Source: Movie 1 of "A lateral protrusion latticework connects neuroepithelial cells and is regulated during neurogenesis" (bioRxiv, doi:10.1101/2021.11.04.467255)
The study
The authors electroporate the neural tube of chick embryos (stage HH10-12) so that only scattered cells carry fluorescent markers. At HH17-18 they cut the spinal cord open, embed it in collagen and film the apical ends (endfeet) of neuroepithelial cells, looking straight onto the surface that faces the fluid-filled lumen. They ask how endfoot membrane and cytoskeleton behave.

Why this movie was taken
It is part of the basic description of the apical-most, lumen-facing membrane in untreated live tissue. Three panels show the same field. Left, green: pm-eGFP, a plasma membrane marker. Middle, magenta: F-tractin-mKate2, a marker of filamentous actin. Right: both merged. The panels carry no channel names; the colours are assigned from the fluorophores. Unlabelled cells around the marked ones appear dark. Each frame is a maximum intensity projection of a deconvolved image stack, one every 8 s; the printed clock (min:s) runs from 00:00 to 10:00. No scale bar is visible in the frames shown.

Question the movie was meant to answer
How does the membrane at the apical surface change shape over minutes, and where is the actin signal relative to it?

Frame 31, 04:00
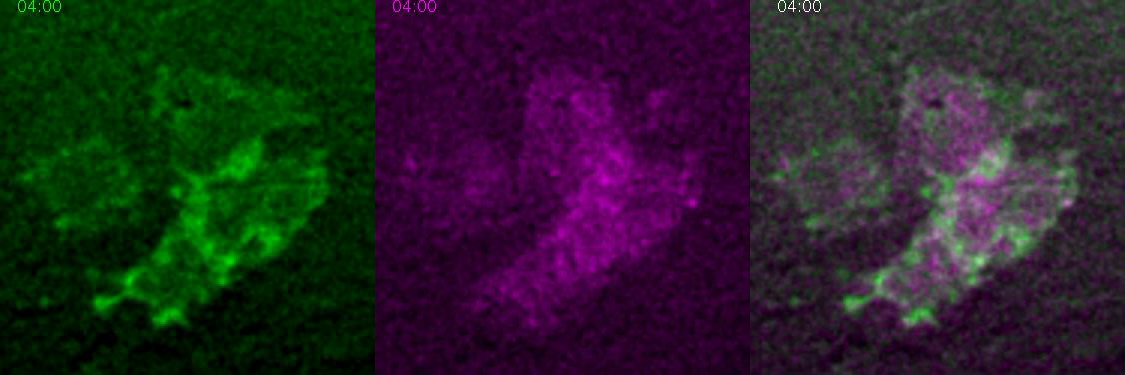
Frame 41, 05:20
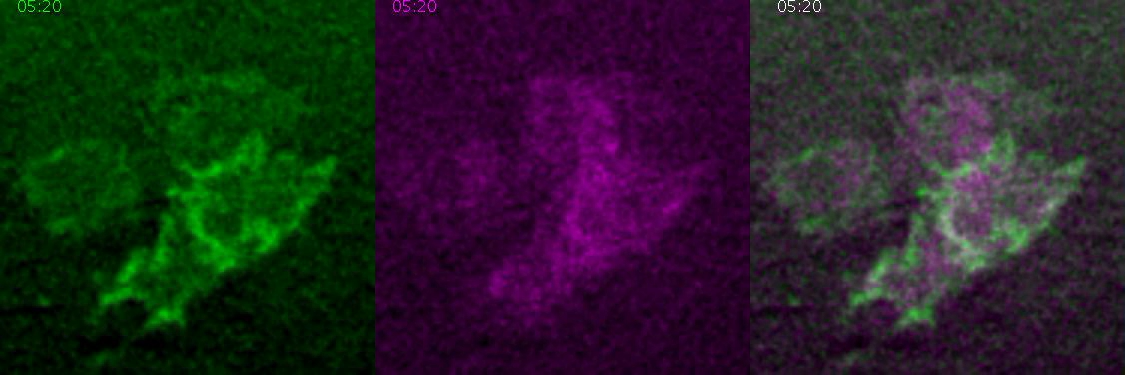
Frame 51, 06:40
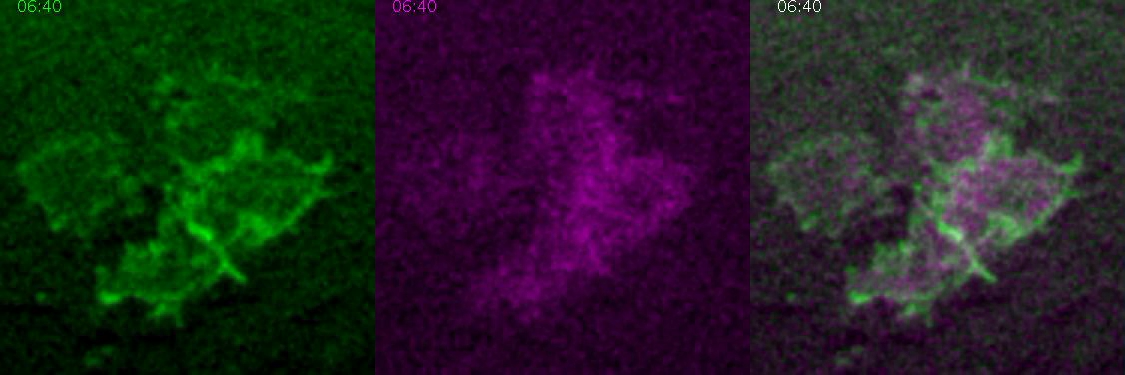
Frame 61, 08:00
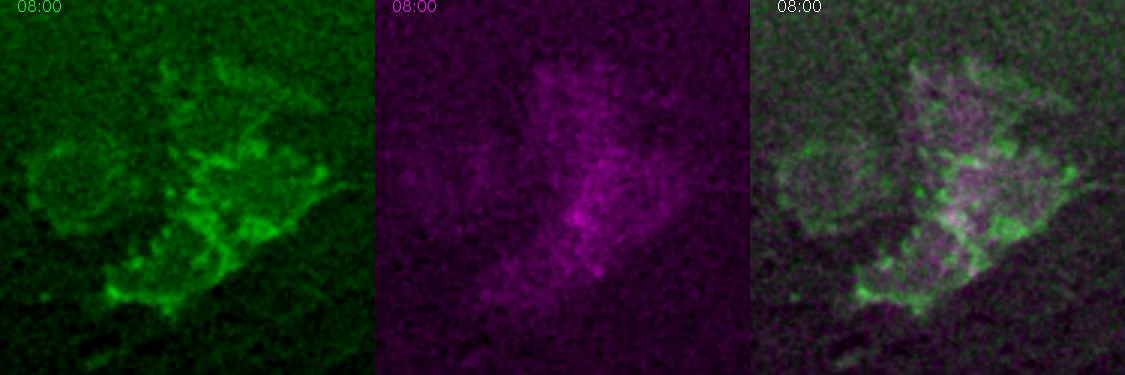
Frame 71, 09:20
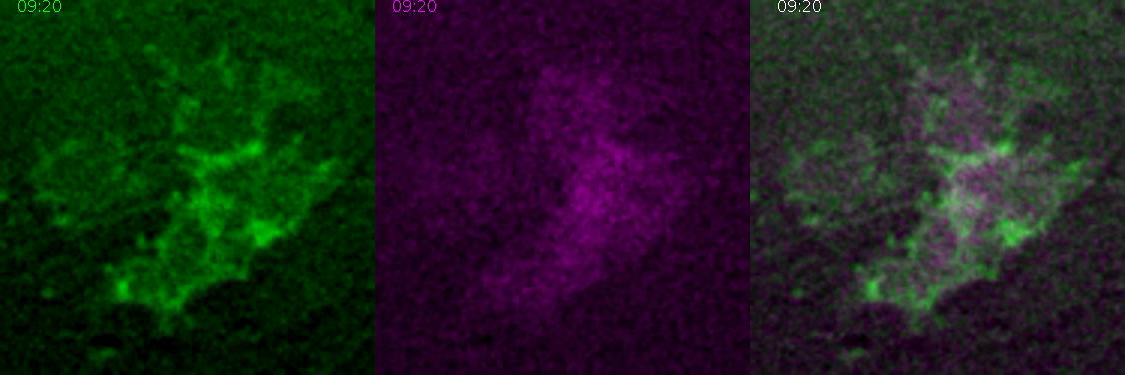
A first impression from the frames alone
F-actin briefly clears from the middle of the brightest endfoot and outlines its periphery. Seen: at 06:32-06:40 F-tractin forms a curved outline around the outer half of the brightest endfoot with a dimmer centre, clearer than in earlier even-filled frames. A weaker version returns near 09:04. The notes say no sharp belt is visible, so this is a partial exception. It coincides with the appearance of the long process. Established: apical epithelial actin exists as junctional and medial pools, and the medial pool can pulse. Inference: the medial pool may be cleared or moved to the edge in episodes, changing how easily the surface deforms. A brief focus shift toward the junctional belt is the main alternative.

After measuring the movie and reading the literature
A standing actin ring briefly stands out
In one chick neural cell tip a faint actin ring that is already detectable for most of the movie becomes clearer for about half a minute, more than noise explains, but the middle is not emptied of actin and nothing here shows that this drives the protrusion growing nearby.

First, what could not be tested: the movie has no raw z-stack, junction marker or myosin reporter, and nothing measures how easily the surface deforms. The claims below concern one endfoot and one clear event.

Chick neural tube cells end at the lumen in small endfeet ringed by an actin belt at their junctions. The first reader saw F-tractin leave the middle of the brightest endfoot around 06:32-06:40 and outline its edge, and proposed that medial actin was cleared as a long process grew.

The moment is real. A ring detector free to move and resize peaks at frame 50 with a score of 0.47. With the event left out of the null, an unchanging image plus real frame noise scores 0.22 +/- 0.06, and 0 of 250 draws reach the observed value. My first null included the event and made it look weaker.

But the ring does not appear from nothing. A ring-free image with the same noise scores about -0.05, and 59 of 59 frames from 18 to 76 exceed its 95th percentile. Frames 1-17 count against a permanently visible ring: 11 of 17 exceed it, and their average shows none, while the cell drifted. Nor does the centre clear: at frame 50 it keeps about 0.55 of the ring signal, and in an ROI chosen on the event the rim rises as the centre falls. A second fixed-ROI test gives a dip of only z -1.7, with larger dips elsewhere. The suggested return near 09:04 is at baseline.

In Movie 2 both endfeet measured have a ring with a darker centre; one stays nearly empty (centre/ring 0.08 +/- 0.11) and the other varies slowly between 0.11 and 0.71. Movie 15 shows clean outlines in sampled frames. The same group described this actin cable at the N-cadherin belt, and Figure S2D-E shows F-tractin at junctions. The simplest reading is that a weak belt briefly gains contrast. That it is junctional is inferred; why its contrast rises is unknown.

A focus shift is less likely: GFP and sharpness do not step, and the other three cells do not change together (upper z -1.9, lower +2.2, left -0.4). The link with protrusion rests on 1 of 3 low-centre moments. The process extends at frames 50-51; at frames 16-23 and 30-37 none extends from that boundary, although at 30-35 one extends from the far end of the lower cell.

Medial actomyosin pulses are known elsewhere, including Xenopus neural epithelium. What is left as new is one brief, modest contrast change in one endfoot, with its cause untested.

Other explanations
(1) A true medial actin loss episode (about 15%): for, frame 50 exceeds the corrected null; against, the centre keeps over half the ring signal, the rim rises too, z only -1.7 in the fixed-ROI test. (2) Focus or depth shift toward the belt (about 8%): for, the upper-cell ratio also dips (z -1.9); against, the lower cell goes the other way (z +2.2), the left cell does not follow (z -0.4), GFP ratio is unchanged (z about 0), sharpness does not step. Raw stacks are needed to settle it. (3) Noise alone (about 2%): 0 of 250 draws. Causal link to the long process: 1 of 3 low-centre moments. The process extends from the boundary at frames 50-51 and lasts to about 55; at frames 16-23 and 30-37 no such process extends there, though at 30-35 one extends from the far end of the lower cell. One coincidence is no test of cause.

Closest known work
PMC5653239 (opened, passages; chick spinal cord, HH17-8): F-tractin actin cable at the N-cadherin belt of endfeet, live en face. Same: tissue, stage, probe, ring. Differs: the passages do not report brief changes in ring contrast; that small change, in one endfoot, is all that is left as new. PMC7043108 (opened, passages; review): medial and junctional actomyosin pools and pulses, including Xenopus neural epithelium; not yet shown in mammalian neural epithelium. Same: proposed mechanism. Differs: organism and outcome (contraction). PMC6424563 (not opened, abstract opening only): medial-apical actomyosin in Xenopus epithelium.

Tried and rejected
First ellipse (275,195) missed the hole and gave the opposite trend. A check returned nothing; rewritten as a check. The a check null included the event and understated it; replaced by a check. Misplaced Movie 2 ROIs replaced by the moving detector. The GFP process ROI included membrane, so frames were inspected. Autocorrelation of the detrended ratio shows no rhythm. Not possible here: raw z-stacks, junction or myosin marker, surface deformability.

